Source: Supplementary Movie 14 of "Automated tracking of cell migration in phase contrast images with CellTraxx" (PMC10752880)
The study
The authors present CellTraxx, a program that tracks unlabelled cells in phase contrast time-lapse images, and compare it with manual tracking and with another automated method, Cellpose segmentation combined with TrackMate (CP+TM), in several human cell lines and migration assays.

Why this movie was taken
It is the CP+TM analysis of a wound healing experiment, for comparison with CellTraxx and manual tracking. A dense layer of HT1080 cells (human fibrosarcoma line; no drug or growth factor is mentioned) was scratched and imaged in phase contrast with a 10X objective in an Incucyte S3, every 5 min for 15 h. The video was cropped to leave about one row of cells along the top and bottom wound edges at the start. There is one panel and no fluorescent marker: grey is phase contrast, and colours are software overlays for the 45 longest tracks only. Coloured lines are tracks, already drawn at full length in the first frame; filled coloured shapes appear to mark tracked cells in the current frame. No clock or scale bar is given.

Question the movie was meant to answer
How do individual cells at the wound edges move over time, and how well does the software follow them?

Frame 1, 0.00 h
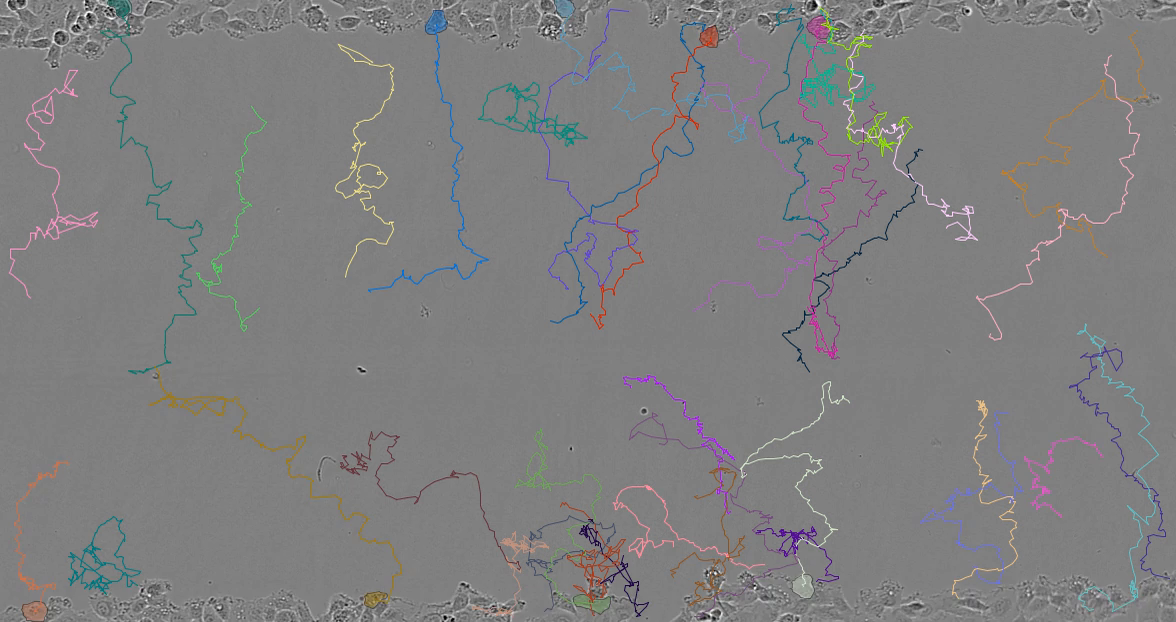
The HT1080 cells have just lost their neighbours on one side: the scratch has left two facing margins of a dense layer, separated by bare substrate on which the cells can crawl. HT1080 is a mesenchymal-type tumour line. In other work, such cells move by pushing out actin-rich lamellipodia, gripping the substrate through integrins and pulling the rear forward with myosin II. Their cell-cell junctions are weak, so they tend to close a gap as loosely coupled individuals rather than as an epithelial sheet. Space alone can bias them inward, because neighbours block spreading on every side but the gap. Contact inhibition of locomotion may add little: in collision assays HT1080 cells did not repel one another but kept moving toward their partner (PMC6589087). The experiment asks how directly and persistently each cell travels.

At this moment invasion has not begun. Both margins are crowded with spread, irregular cells and some rounded, bright-rimmed ones, probably dividing or loosened by the scratch, while the gap holds only scattered debris. The few cells marked as tracked all sit at the margins. The drawn tracks are the software's record of what follows: many run inward, others double back or tangle. Some begin and end within the gap, so they cannot cover a cell's whole journey from the margin, and sharp zigzags may partly reflect segmentation error.

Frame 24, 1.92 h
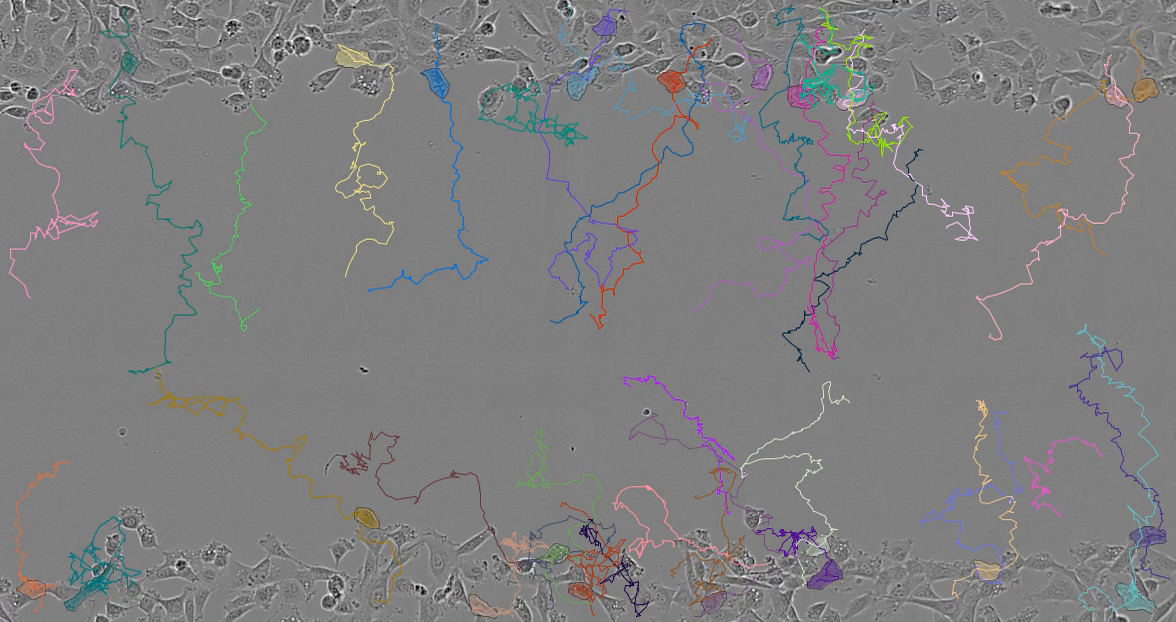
Both wound margins are now invading: cells have crawled onto the bare substrate and about a fifth of the gap's width is gone, taken from both sides. Both edges already creep inward within the first 20 minutes, at nearly the pace they keep over the next hour. No clear lag is evident, so the edge cells probably extended Rac- and actin-driven protrusions into the free space within minutes.

Spreading alone cannot explain the advance, because tracked cells move bodily inward, and others follow from beyond the crop and refill the band behind them. That band has loosened: crowded cells have become spread or elongated, with substrate showing between them. The front is ragged, with single cells projecting ahead, which fits weakly coupled mesenchymal migration better than a cohesive sheet.

Individuals differ, too. One tracked upper-margin cell heads almost straight inward, a neighbour travels obliquely, and the lower-left tracked cell advances little. More cells are marked now, so many tracks start after the scratch and miss the earliest movement.

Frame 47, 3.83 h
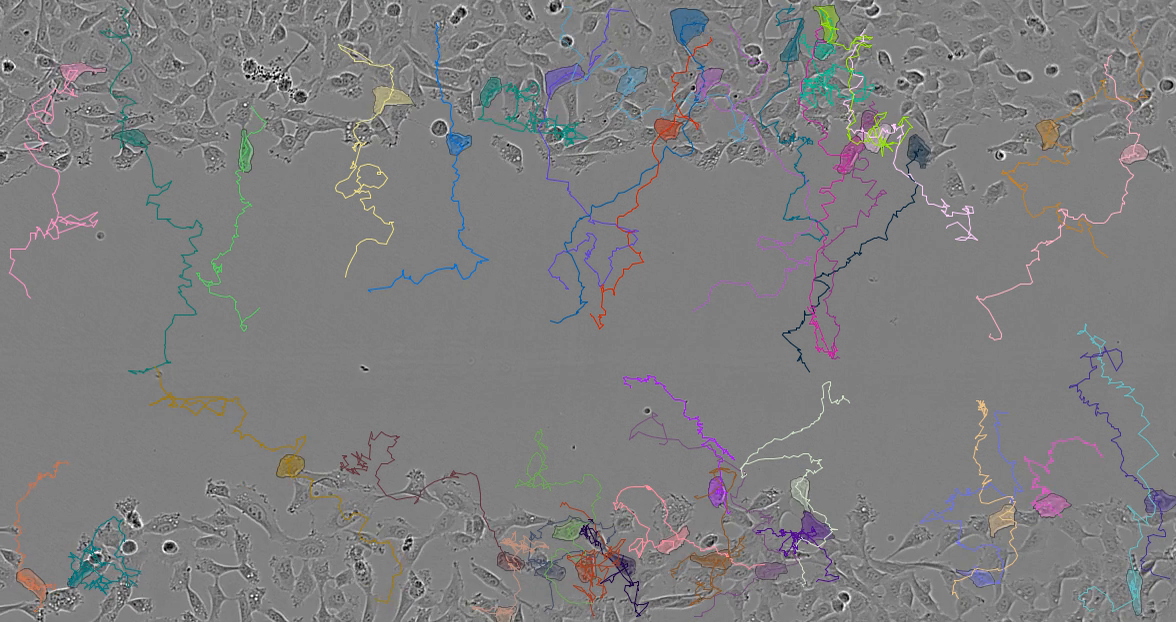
The invasion is continuing from both sides, now carried by cells crawling singly or in small groups. Both margins have moved further inward without a visible stall, about two fifths of the gap's width is gone, and the bands behind them stay populated but loose, so cells are still arriving from beyond the crop.

One tracked cell at the upper right shows the crawling cycle: it stretches obliquely into a spindle by 3.17 h, shifts inward, then is compact again by 3.83 h. That fits front extension followed by myosin-driven rear retraction. Nearby, two front cells that were separate at 3.42 h touch at 3.50 h and are apart again by 3.75 h. They collide and part within minutes, which could be contact inhibition of locomotion or simply a weak contact that failed to hold.

A rounded, bright cell there stays single until 3.00 h, furrows at 3.08 h and is an adjacent rounded pair by 3.17 h, so it has divided. Mitosis therefore adds cells near the front, though the steady advance reflects migration.

Direction remains individual: the lower-left leader travels obliquely, while the cell at the far lower left makes almost no net progress.

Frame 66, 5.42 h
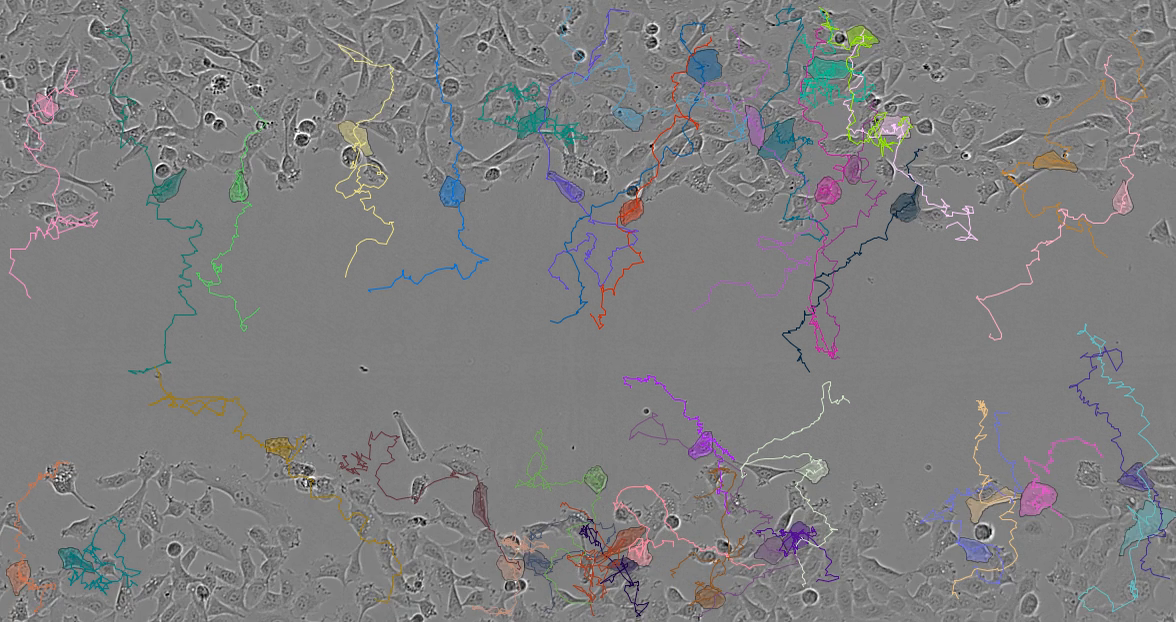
The invasion continues from both sides, but unevenly: the HT1080 cells speed up, pause and turn individually rather than advancing as a sheet. Across much of the upper margin, tracked cells move inward together; one in the upper middle progresses steadily. Its neighbour moves from within the band to the edge by about 4.67 h, then nearly stalls, so followers can become front cells, although a label swap between cells could mimic such a run. At the upper right, the lone cell ahead of the others does not keep its lead, and the margin catches up. Such pauses probably reflect loss and rebuilding of a dominant Rac-driven protrusion.

Polarity also differs. One upper-right cell elongates along the margin and gains little ground, while a slender lower-margin cell now points into the gap. The lower-left leader first advances, then turns sideways, and the lower-right tracked cells barely progress. Rounded cells, some paired, remain among the crawlers, probably including mitoses.

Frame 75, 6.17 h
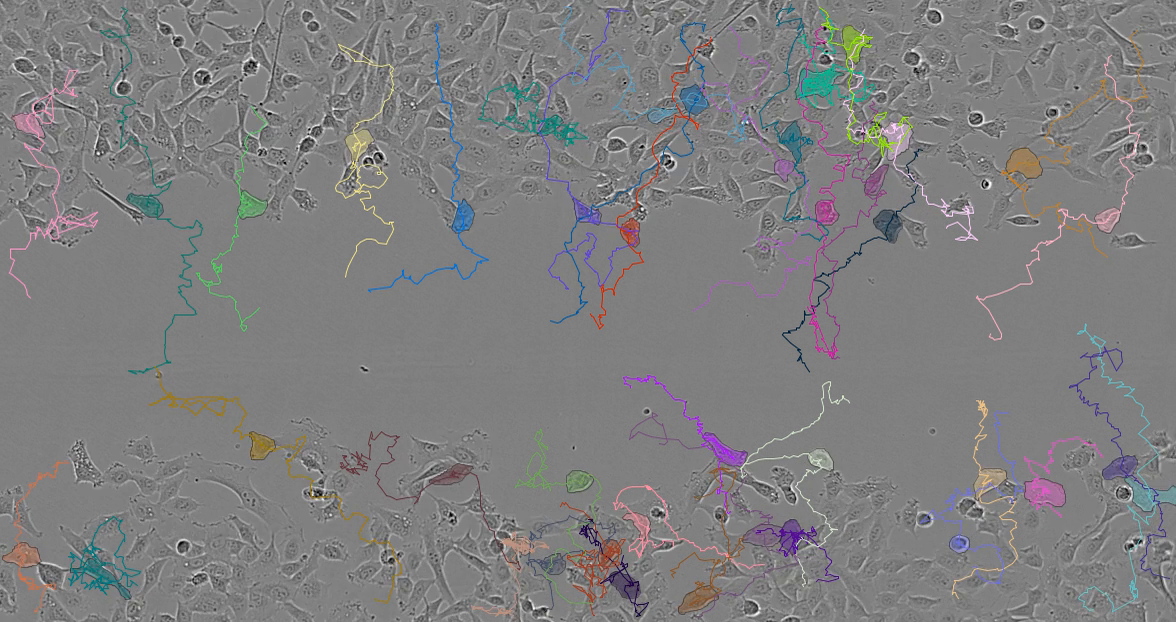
The HT1080 cells are proliferating while they invade. At the lower-right margin, a cell that has stayed rounded since 5.42 h becomes two touching round cells between 5.83 and 5.92 h, and they are still paired at 6.17 h. That sequence fits cytokinesis and strengthens the earlier inference of mitosis. Near the right end of this margin, another cell draws in its processes and becomes round and bright by 6.00 h, probably entering mitosis. Rounding dismantles most adhesions and protrusions, so such a cell temporarily stops contributing to migration.

The upper front meanwhile advances modestly, with several tracked leaders moving inward by roughly one cell width or less. Their neighbours show that free space does not fix polarity: a spindle-shaped cell at the upper right moves mostly along the margin, and the slender lower-margin cell, which pointed into the gap, broadens by 5.67 h and then lies obliquely, although still shifting inward. Its dominant protrusion has probably been replaced by a lateral one. The large tracked cell at the lower right stays spread but barely moves.

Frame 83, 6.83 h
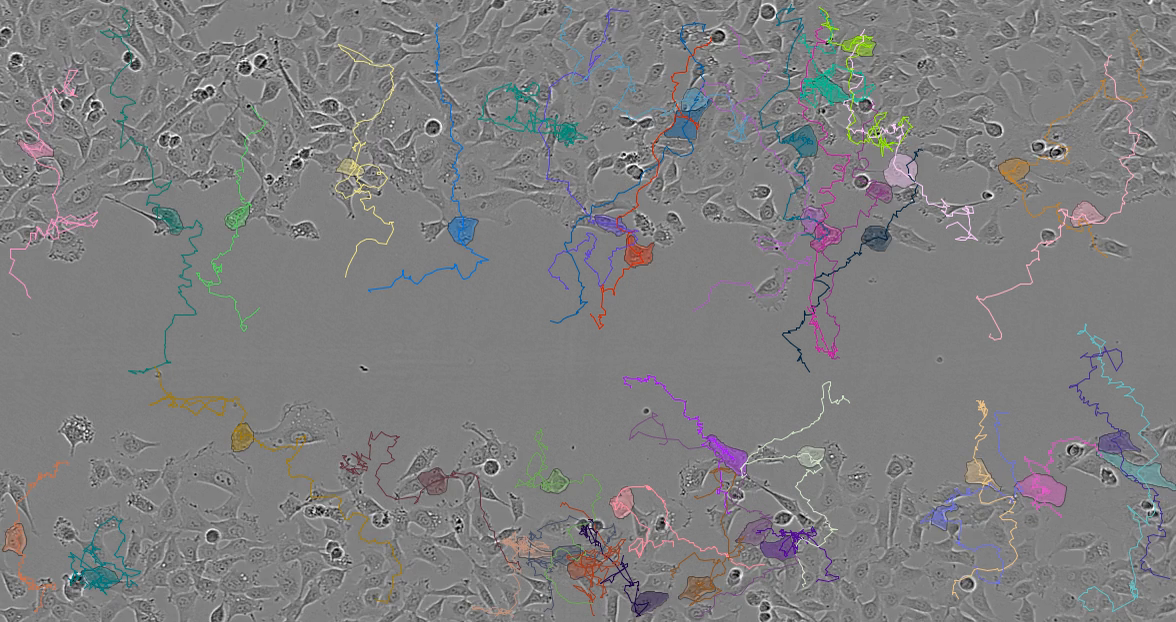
The HT1080 invasion keeps its pace while several front cells round up and divide. The gap narrows about as fast as over the previous two hours and is now a little over a third of its starting width, so mitosis at the edge does not stall the front as a whole.

At the lower-right margin, a tracked cell that was round stays so until 6.33 h and is a touching pair by 6.42 h. In that same step its label jumps to a spread neighbour, so this track joins two different cells. A spread cell at the front nearby stays flat until 6.42 h, is round and bright by 6.50 h and remains so, without visible division yet. This is probably mitotic entry, with adhesions dismantled and cortical myosin raising tension. In the middle of the upper margin, a rounded cluster fades after 6.58 h, perhaps as daughters re-spread.

Crawling continues around them. The tracked leaders in the upper middle advance by less than a cell width, while an untracked cell just left of the upper-right group moves well ahead of its neighbours, as weak junctions would allow. The lower-left leader shifts mainly sideways, and the cell beside it flattens into a broad fan, probably a Rac-driven lamella.

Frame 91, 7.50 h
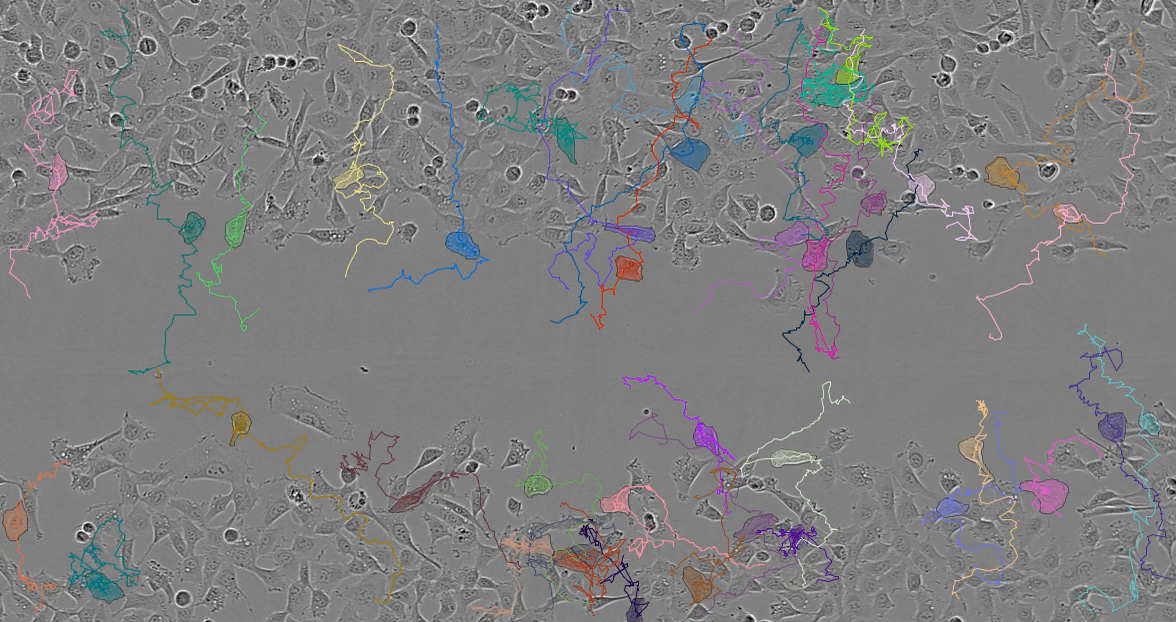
The HT1080 fronts keep taking small inward steps, each cell running its own crawling cycle, while the leading cell stalls. At the upper right, a tracked front cell stretches obliquely by 7.17 to 7.25 h, then becomes compact with its body further into the gap by 7.50 h, and its neighbour also moves obliquely inward. The untracked cell ahead of them keeps ruffling edges but shifts mainly sideways, so its lead shrinks. A broad lamella evidently does not guarantee travel; its protrusions probably compete without one dominating. The fan-shaped lower-left cell shows the opposite: it separates from the leader beside it and moves steadily inward behind its lamella.

Across the gap, the slender lower-margin cell advances along its long axis while its rear narrows to a tail, as expected if myosin II contraction and adhesion release lag behind the front. The pale-tracked cell beside it instead elongates along the margin from about 7.08 h and gains almost no ground. Just behind the upper-right front, a compact cell becomes round and bright by 7.50 h, probably entering mitosis.

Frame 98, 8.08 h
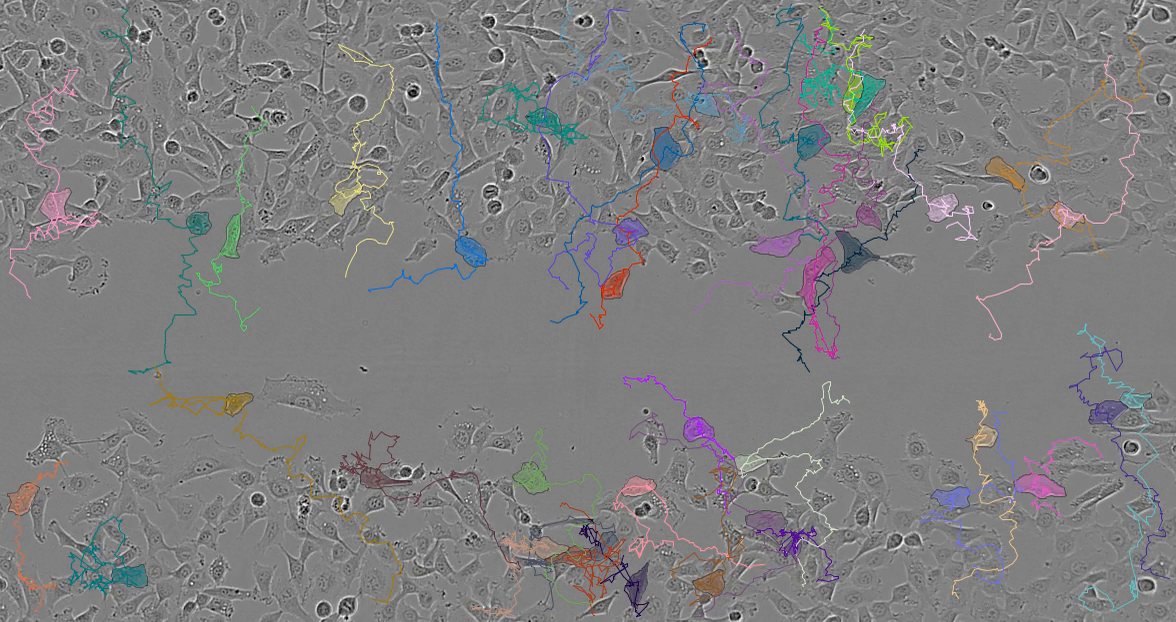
The HT1080 cells are cycling between stretching and contracting while mitosis continues just behind the front. There, the cell that had rounded by 7.50 h is a touching pair by 7.67 h, and its daughters are flattening by 7.92 h. The division confirms the earlier reading and adds a cell without itself advancing the margin.

At the upper-right front, one tracked cell stretches inward into a long spindle by 8.08 h, alongside the nearly stationary cell ahead of it. Its neighbour spreads into a triangle whose drawn-out corner touches the next cell, perhaps a lamella pulling against a persistent adhesion. Across the gap, the slender cell retracts into a compact shape with little advance, as expected if rear contraction outpaces new protrusion. The pale-tracked cell now travels along its axis, but along the margin: being polarised does not ensure inward travel. The lower-left leader and its fan-shaped neighbour do shift inward.

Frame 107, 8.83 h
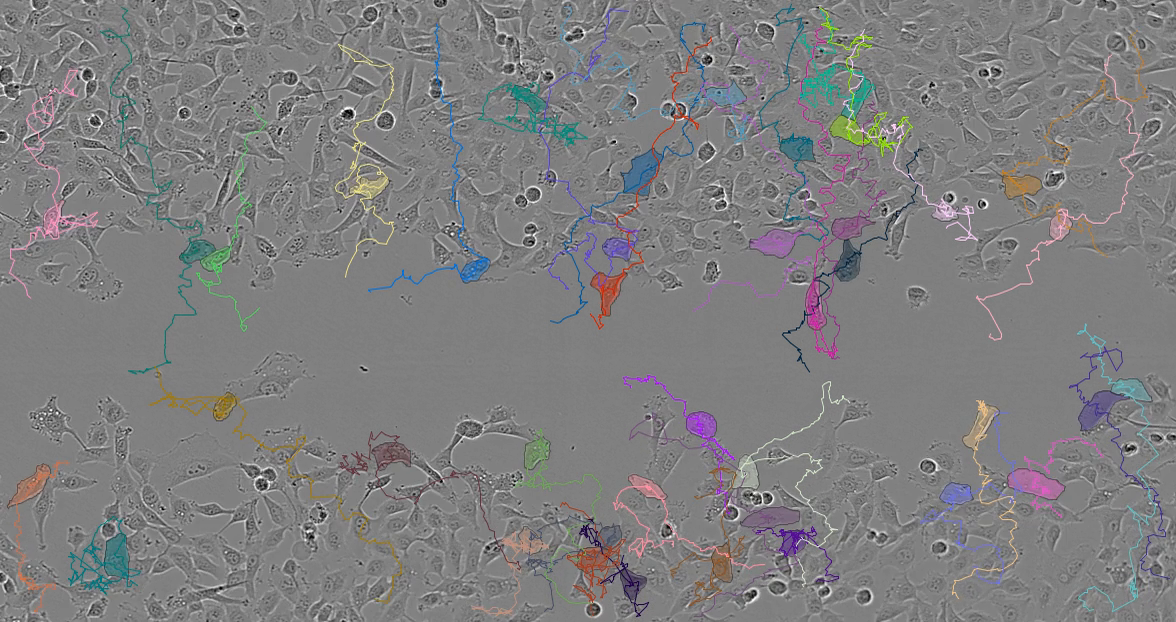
The HT1080 front is shedding single cells into the gap, as brief cell contacts give way. At the upper-right margin, the triangular tracked cell stays tethered by its drawn-out corner until 8.33 h. By 8.42 h the link is gone, that cell is compact, and its former partner then crawls inward alone by roughly one cell width. This fits a weak adhesion failing under actomyosin tension, or a retraction fibre snapping. Contact inhibition of locomotion could also send the partner away, but HT1080 cells do not repel one another in collision assays (PMC6589087).

The adjacent spindle-shaped tracked cell completes its crawling cycle: it stays stretched until 8.33 h, then its rear shortens while its body moves deeper into the gap. At the left, two upper-margin leaders also advance, whereas the lower-left leader shifts mainly sideways.

Across the gap, a projecting cell narrows to a teardrop at 8.50 h and is round and bright by 8.58 h, drawn back toward the margin. It is probably entering mitosis, giving up ground as its front adhesions release.

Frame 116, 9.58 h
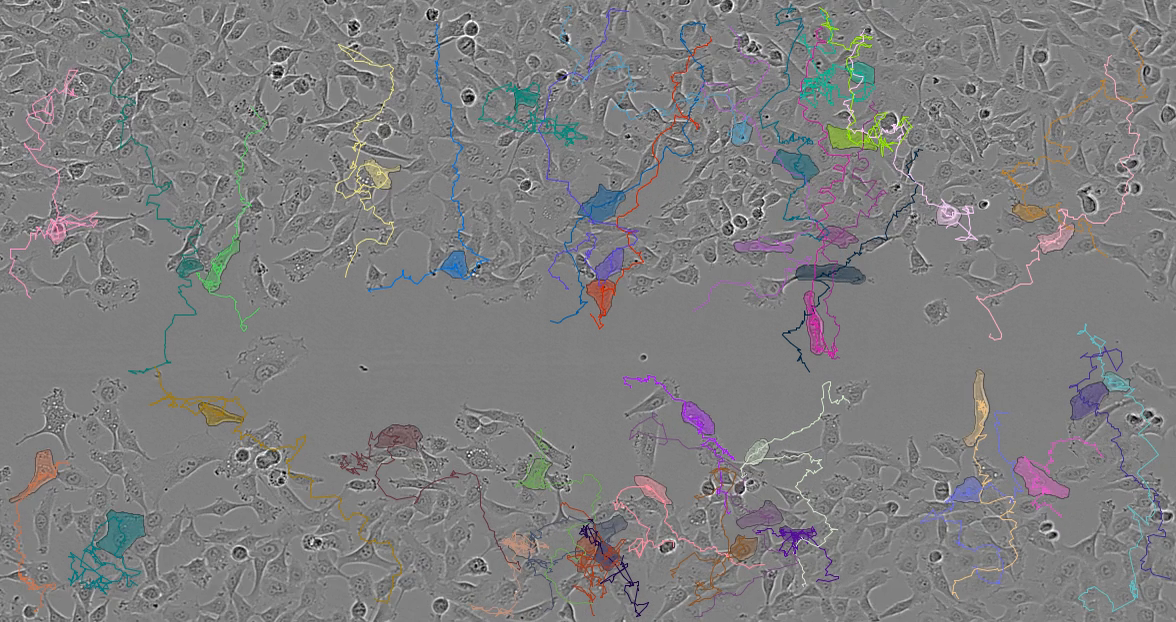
The HT1080 cells keep renewing their crawling cycles, most of them more by reshaping than by travelling, and the gap stays open. The lower-right tracked front cell spreads a broad front at 9.33 h, then stretches into a long spindle by 9.50 to 9.58 h. Its tip reaches further into the gap while its rear hangs back, so protrusion is again running ahead of rear release. Opposite it, a triangular tracked cell broadens its front, loses its trailing tail between 9.33 and 9.50 h and ends up lying along the margin. Its lateral protrusions have probably won, turning its axis away from the gap.

The untracked fan-shaped cell is the exception. Long since free of the lower-left margin, it crawls on alone with its lamella leading, keeping one polarity while its neighbours lose theirs. In the upper middle, a tracked follower moves about one cell width inward, closing on leaders that barely advance.

At the lower-right front, a rounded cell becomes a touching pair by 9.00 h, and the daughters flatten by about 9.17 h, consistent with rapid re-adhesion after cytokinesis. Mitosis therefore interrupts crawling only briefly.

